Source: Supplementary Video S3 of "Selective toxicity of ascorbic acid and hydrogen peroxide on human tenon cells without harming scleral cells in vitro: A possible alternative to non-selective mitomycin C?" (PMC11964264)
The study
The authors grow primary human Tenon fibroblasts (TF) and scleral fibroblasts (SF) from tissue of glaucoma patients who had trabeculectomy, and use live-cell imaging to test how compounds considered for controlling wound healing after glaucoma surgery act on each cell type.

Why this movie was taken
It is part of the ascorbic acid (AA) experiments on each cell type cultured alone. Four panels: top row TF, bottom row SF; left column without ("wo") AA, right column with 6 mM AA in the medium. Grey is phase contrast; blue is Hoechst 33342, which labels nuclei. No death dye is shown in this movie. Cells are in 48-well plates, imaged with a 4X objective. The methods give one image every 20 min; the caption says 36 h in total, and the small clock in each panel is hard to read. The dark, blue-tinted round area in the middle of each panel is there from the first frame and is not explained. Scale bar 1000 µm.

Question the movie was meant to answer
How do Tenon and scleral fibroblasts look and behave over time with and without 6 mM ascorbic acid?

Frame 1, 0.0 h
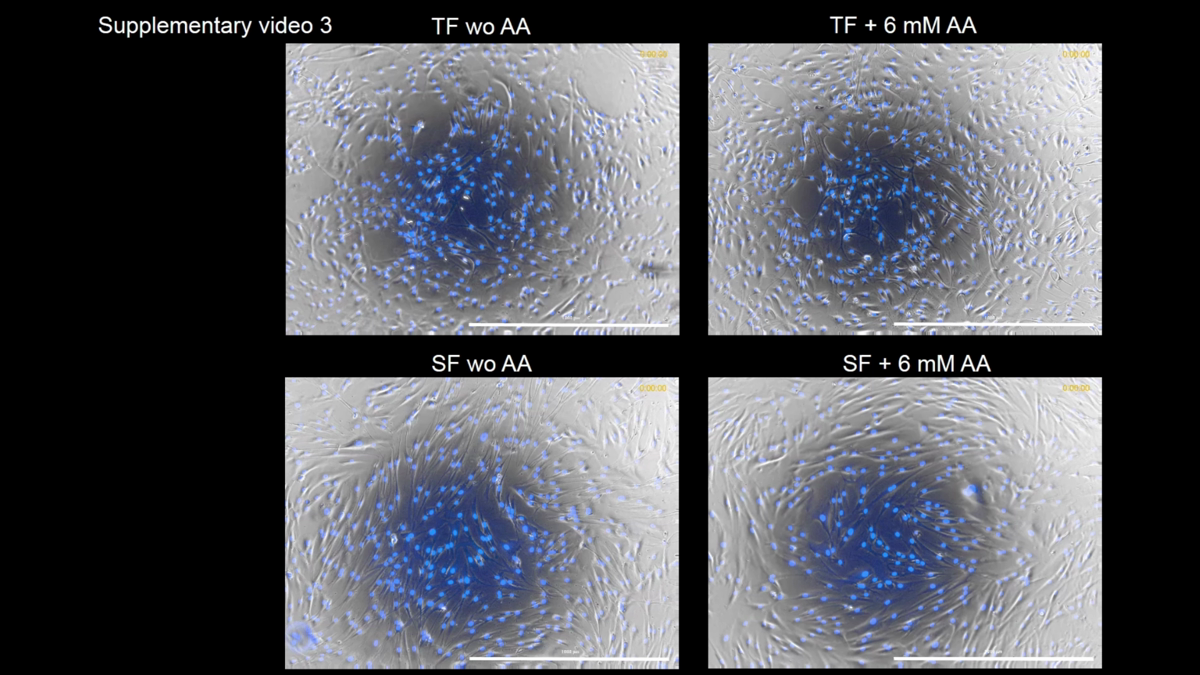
These are fibroblasts from the two tissues a trabeculectomy cuts through: Tenon's capsule, the loose connective tissue under the conjunctiva, and the dense collagenous sclera. After surgery such cells normally attach, migrate, divide, and lay down and contract collagen, and that scarring can close the new drainage route for aqueous humour. Ascorbate takes part in this in opposing ways. At low doses it keeps the prolyl and lysyl hydroxylases working, so collagen can fold and be secreted; at millimolar doses in culture it can oxidise with trace metals and generate hydrogen peroxide, which can kill cells. Aqueous humour itself holds roughly 1 mM, so 6 mM tests whether excess restrains these cells, and whether the two types differ in tolerance.

At the start all four cultures look healthy: most cells are attached and spread, with smooth oval nuclei and only scattered rounded, refractile cells that may be dividing or detaching. Tenon fibroblasts form a dense but patchy layer of short, variously oriented cells with bare gaps. Scleral fibroblasts are longer and align with neighbours in sweeping streams, as crowded spindle cells do. Ascorbate has no evident effect yet. Hoechst enters living and dead cells alike, and the brighter central nuclei follow the dark zone in every panel, so that brightness probably reflects imaging rather than chromatin condensation.

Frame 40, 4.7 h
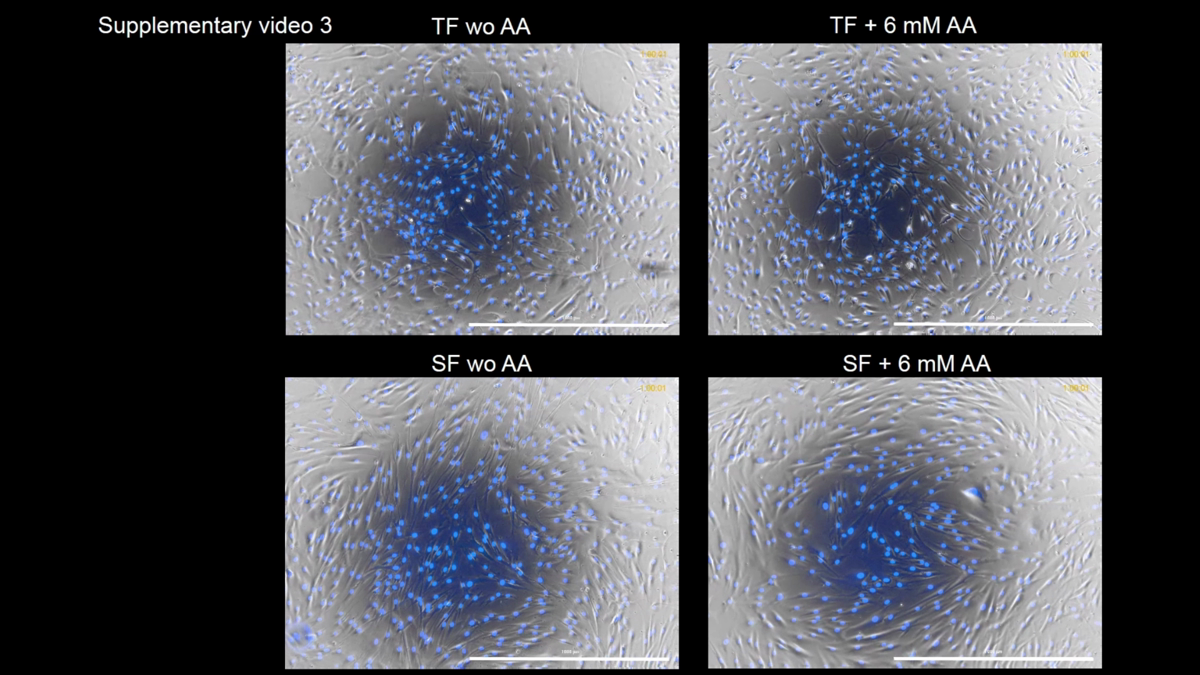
All four cultures are still alive and moving one hour in by the panel clocks, and 6 mM ascorbate has not yet caused widespread loss of either cell type. Untreated scleral fibroblasts shift among their neighbours while keeping their streams, as expected when crowded spindle cells glide along one another. Most of their rounded, refractile cells are already gone from the layer by the 20-minute image; they may have been loosely attached or floating, though some could have been finishing division and respread. Untreated Tenon fibroblasts also rearrange, but remain less aligned, and their largest bare gap (about 0.05 mm²) has only begun to shrink.

With ascorbate, scleral cells stay long, attached and about as mobile as their controls. A few more Tenon cells look bright and compact near the centre, which could be mitosis or early retraction; too few are affected to call it toxicity.

In other cells, millimolar ascorbate is toxic mainly through the hydrogen peroxide it generates, and catalase activity helps set resistance (PMC3404974). After only an hour, intact layers could mean that peroxide has not built up, that catalase and glutathione systems are coping, or that damage is not yet visible.

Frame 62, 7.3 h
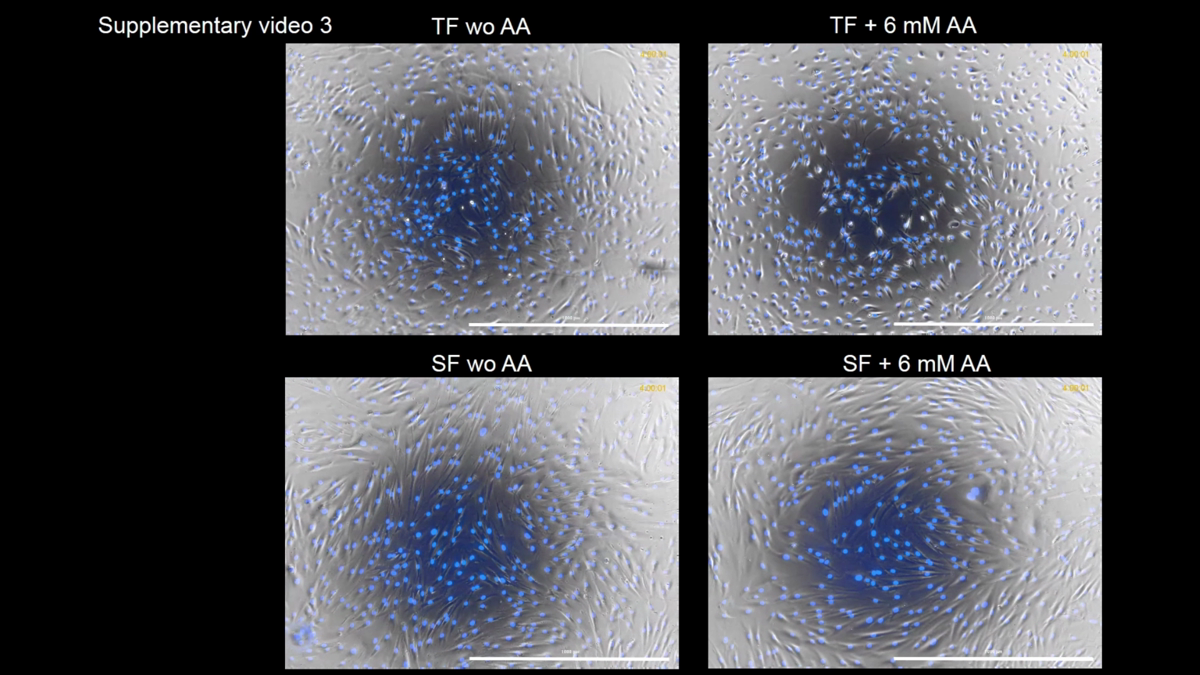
Tenon fibroblasts in 6 mM ascorbate are now losing their spread shape across the whole layer. Between about 1:00 and 4:00 on the panel clocks, thin processes are pulled in and tapered cells shorten in the centre and in the periphery alike, with no clear front passing from one to the other, as expected if all the cells meet the same medium. By the end most are short and compact, though only a minority are brightly refractile. The bright cells seen earlier near the centre stay bright and contracted for hours, so they were more likely retracting than dividing. Nuclei are still present in large numbers, so the cells are letting go of their surroundings rather than disappearing. Without a death dye, this shows injury but not yet death.

Untreated Tenon cells do the opposite: they stay spread and move into the bare ground, so their largest gap has lost roughly a third of its area. This argues against a general culture or imaging stress. Scleral fibroblasts keep their long, aligned form with or without ascorbate, so the response depends on cell type. Probably peroxide from oxidising ascorbate is draining ATP and disrupting adhesions and the actin cytoskeleton in Tenon cells, while scleral cells may clear it better. The Tenon layer has about one and a half times as many nuclei per field as the scleral one, so sparser cells sharing the peroxide is an unlikely explanation.

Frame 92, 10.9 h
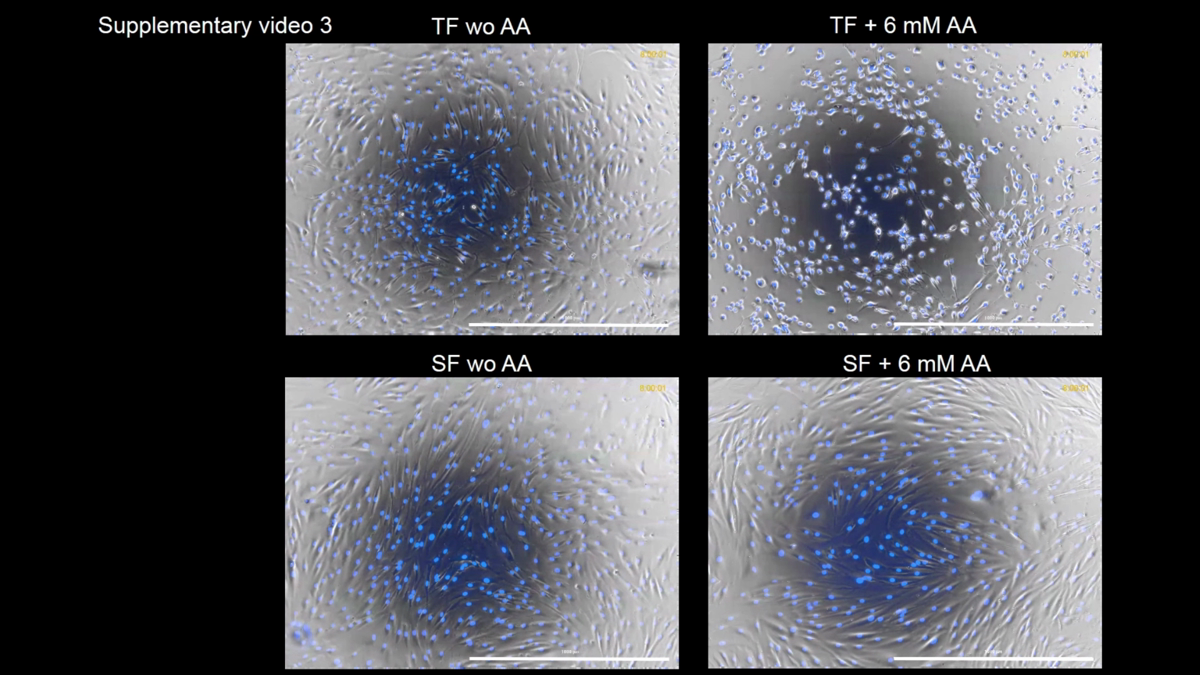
Tenon fibroblasts in 6 mM ascorbate have gone from partial retraction to almost complete rounding. Over these hours, tapered cells progressively become compact, refractile balls, and many end up in clumps or short chains with bare substrate between them. With so few spread protrusions left, this is unlikely to be directed migration; cells that still hold onto one another are probably drawn together as their grip on the substrate fails, or drift loosely. A few elongated cells hold out along one side, so sensitivity varies within the population. Most rounded cells still contain a nucleus and stay refractile, so wholesale lysis is not evident; whether they are dying or could respread remains open. Gradual rounding fits cumulative oxidative injury to adhesions and cytoskeleton, although the peroxide itself is not measured.

Scleral fibroblasts in the same dose remain spread and aligned, much like their untreated counterparts, and untreated Tenon cells stay spread. The difference between cell types has therefore widened, rather than scleral cells merely lagging by an hour or two.

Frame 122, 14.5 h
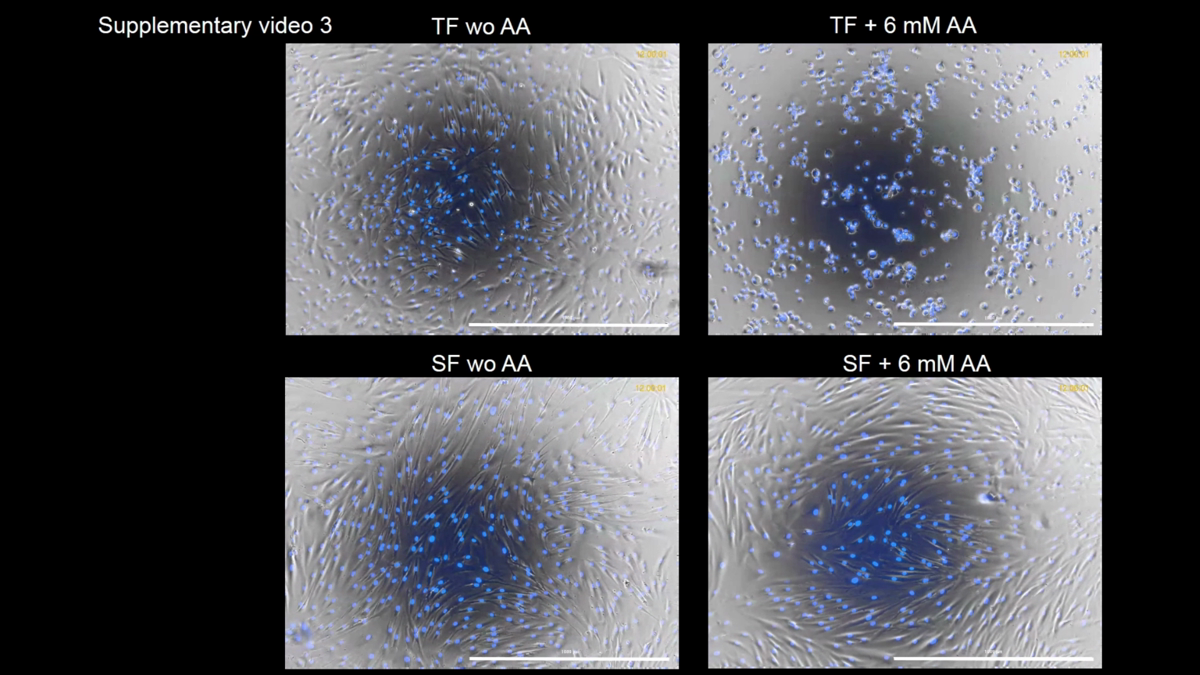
Tenon fibroblasts in 6 mM ascorbate are passing from retraction into what is probably death. Between 8:00 and 12:00 on the panel clocks, the last elongated cells, which had held out along one side, pull in and round within about two hours, so their resistance was only a delay. Rounded cells keep drawing into tighter clumps and chains, and cell-free ground roughly doubles, from about 7% to 16% of the field. Their movement then fades, and none visibly respreads.

Many also lose their bright refractile rim, most of it between about 9 and 11 h, and some look like swollen, pale spheres. A living rounded cell is refractile because its cytoplasm is dense, so dimming suggests that ATP-starved cells are losing ion and volume control and their membranes are starting to leak. That fits oncotic or secondary necrosis better than reversible detachment, though a focus shift could add to the dimming and no death dye confirms it. Hoechst-stained nuclei remain, so the cell bodies have not disintegrated.

Untreated Tenon cells finish closing their largest bare gap over the same hours, so the same cell type fills open ground in one dish and gives it up in the other. Scleral fibroblasts keep their spread, aligned streams at the same dose.

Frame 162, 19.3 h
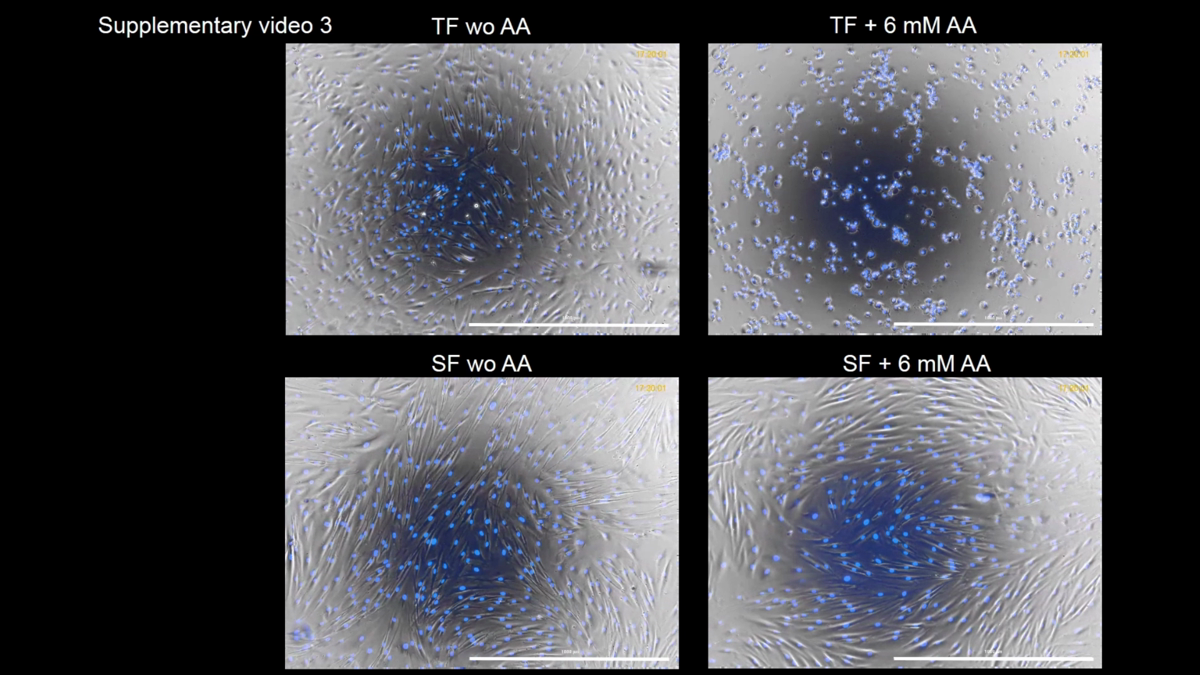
Tenon fibroblasts in 6 mM ascorbate have all but stopped changing between 12:00 and 17:20 on the panel clocks. Their nuclei shift only about 2 µm in two hours, against 13 µm while the cells were rounding, and none respreads. Living rounded fibroblasts would usually bleb, shuffle or put out protrusions, so this stillness strengthens the case for death, though without a death dye it cannot prove it. The bodies are not drifting either, so remnants of adhesion or matrix probably still tether them. Hoechst still marks their nuclei because DNA outlasts metabolism.

Scleral fibroblasts at the same dose are not only alive but dividing. At about 15:40 and 16:00 two cells round up, turn refractile and within 20 to 40 minutes split into paired nuclei, so at least some can still assemble a spindle, complete anaphase and respread. Others glide within a curved, aligned stream, their nuclei moving about 15 µm in two hours against 21 µm in the untreated scleral layer. That could be mild slowing, but the wells also differ in density and pattern. Untreated scleral cells draw into narrower, more parallel bundles, and untreated Tenon cells stay spread and mobile.

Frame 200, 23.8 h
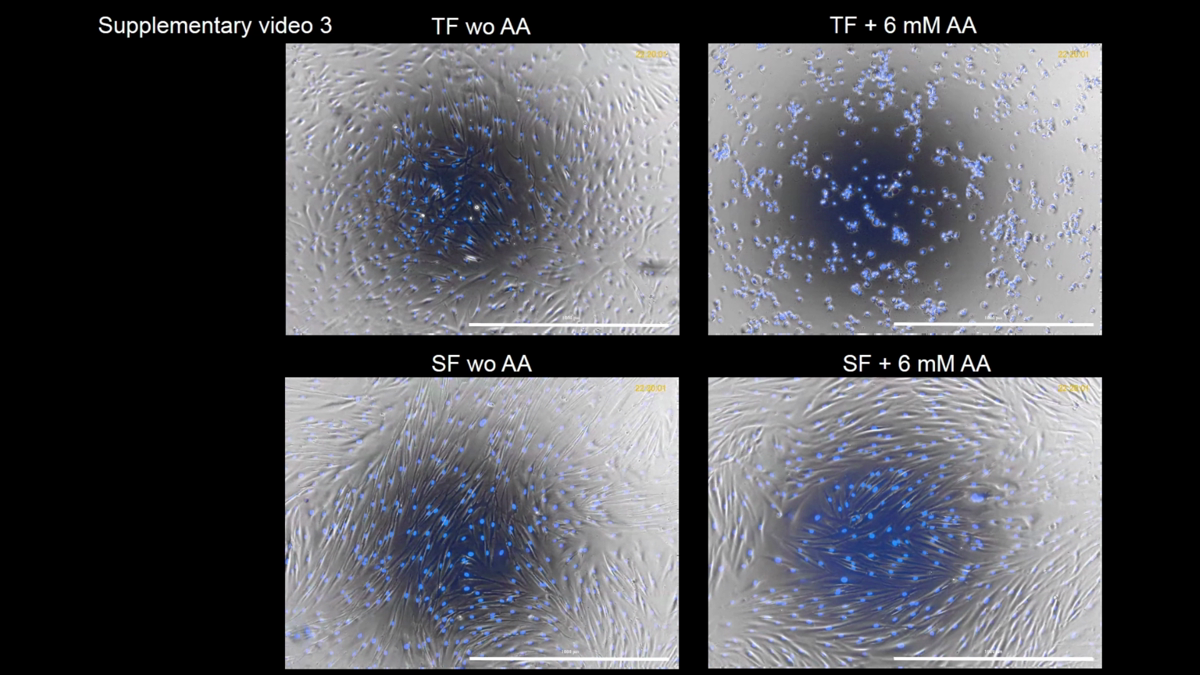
Untreated scleral fibroblasts are still gliding within their streams, and some are dividing. Between 17:20 and 22:20 on the panel clocks, cells at two places in the layer, at about 20:00 and 21:00, turn round and refractile for roughly 40 minutes. Each then gives paired bright bodies and paired nuclei that settle back among their neighbours, as a cell does when it loosens its adhesions for mitosis and its daughters respread. Not every bright body is dividing: one small bright body in the scleral layer persists for at least two hours, and a few in the untreated Tenon layer stay put for longer, so those are more likely dead or arrested cells or debris; their neighbours remain spread and mobile.

Scleral fibroblasts in 6 mM ascorbate also keep shifting within curved, aligned streams, so their tolerance shows no sign of running out. No equally clear division is visible there in these hours, but two events against none are too few to compare rates. Treated Tenon cells stay rounded in the same clumps, with nuclei moving only about 1 µm in two hours and no visible recovery, further supporting death.

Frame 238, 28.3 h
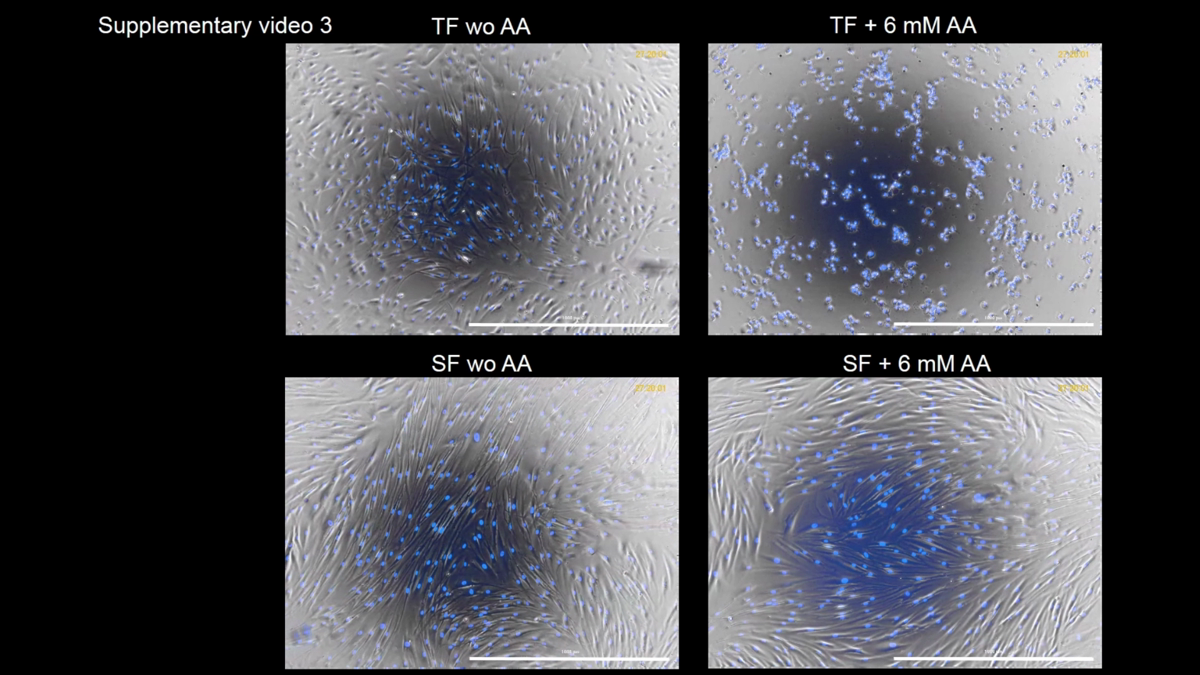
Scleral fibroblasts in 6 mM ascorbate are still reorganising their layer as a living sheet. Between 22:20 and 27:20 on the panel clocks, the curved stream in the middle turns into a wedge: cells from two directions converge on a point at one edge of the centre and fan out from it. Crowded spindle cells align with their nearest neighbours, so streams of different orientation have to meet at such points. Moving them takes working adhesions and actomyosin. Some cells below and beside the wedge look narrower and brighter, probably thicker from crowding or tension; mild late stress or focus could also explain it, but they stay elongated and attached.

Treated Tenon cells remain motionless in the same clumps, which favours irreversible injury. Small dark specks now appear among them, from about 24 h, at places that were clear before, and grow without moving. They have no counterpart in the treated scleral layer or in either untreated culture, so they are probably solid particles forming in that dish rather than general debris, though what they are made of is not shown.

Both untreated cultures stay spread and keep shifting, and another untreated scleral cell rounds at about 23:00 and splits into two bright bodies.

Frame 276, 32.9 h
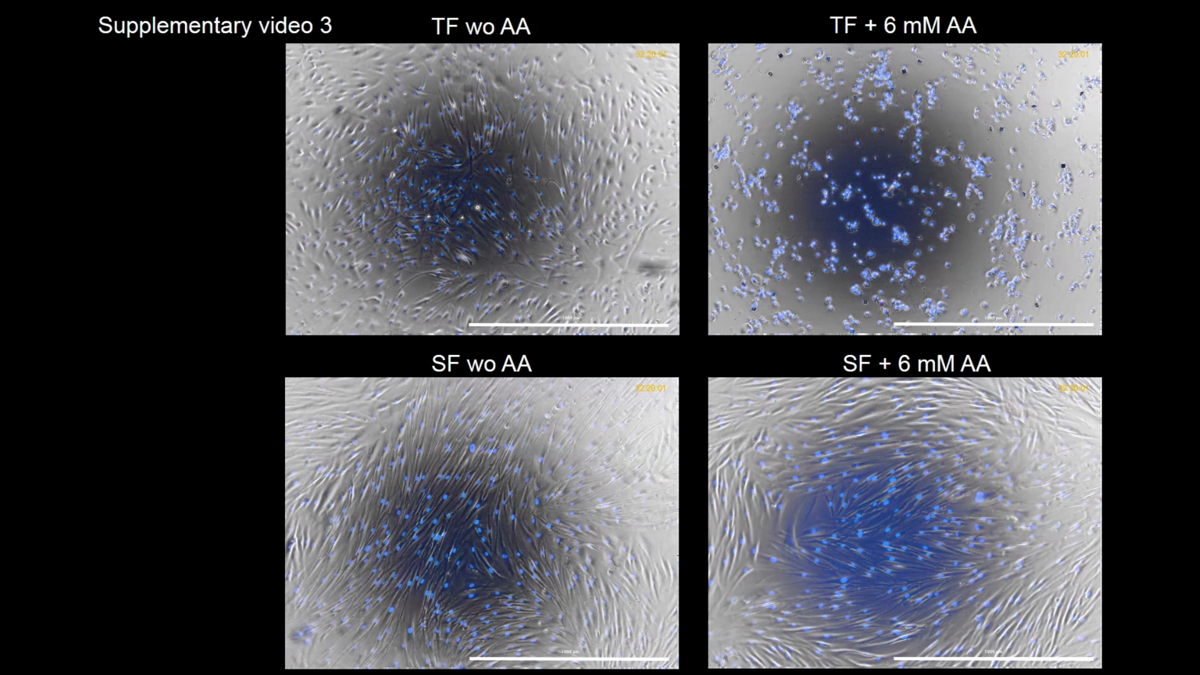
Scleral fibroblasts in 6 mM ascorbate are still alive and remodelling their layer. The point where streams converged becomes blunt: between 27:20 and 32:20 on the panel clocks a few cells at the tip turn across it and bend into an arc, while those behind still fan out. In crowded myoblast layers, comet-shaped misfits in alignment organise contractile flows, and cells pile up at the head of those that stay put (PMC10019763), so neighbours are probably pushing or pulling the tip cells round here too. Cells beside the centre that had looked narrow and bright remain elongated and become better aligned, which makes late stress less likely than crowding.

Treated Tenon cells keep the same clumps and do not respread. The dark specks among them have grown in place into sharp-edged squares and diamonds, so most are crystals rather than condensing corpses. Ascorbate breaks down without enzymes to oxalate (PMC7823532), which precipitates with calcium, so calcium oxalate is a reasonable guess; a phosphate salt is another. The scleral dish received the same dose without obvious crystals, so dead Tenon cells may have helped by seeding them or releasing ions.

Untreated Tenon and scleral cells stay spread and keep shifting.

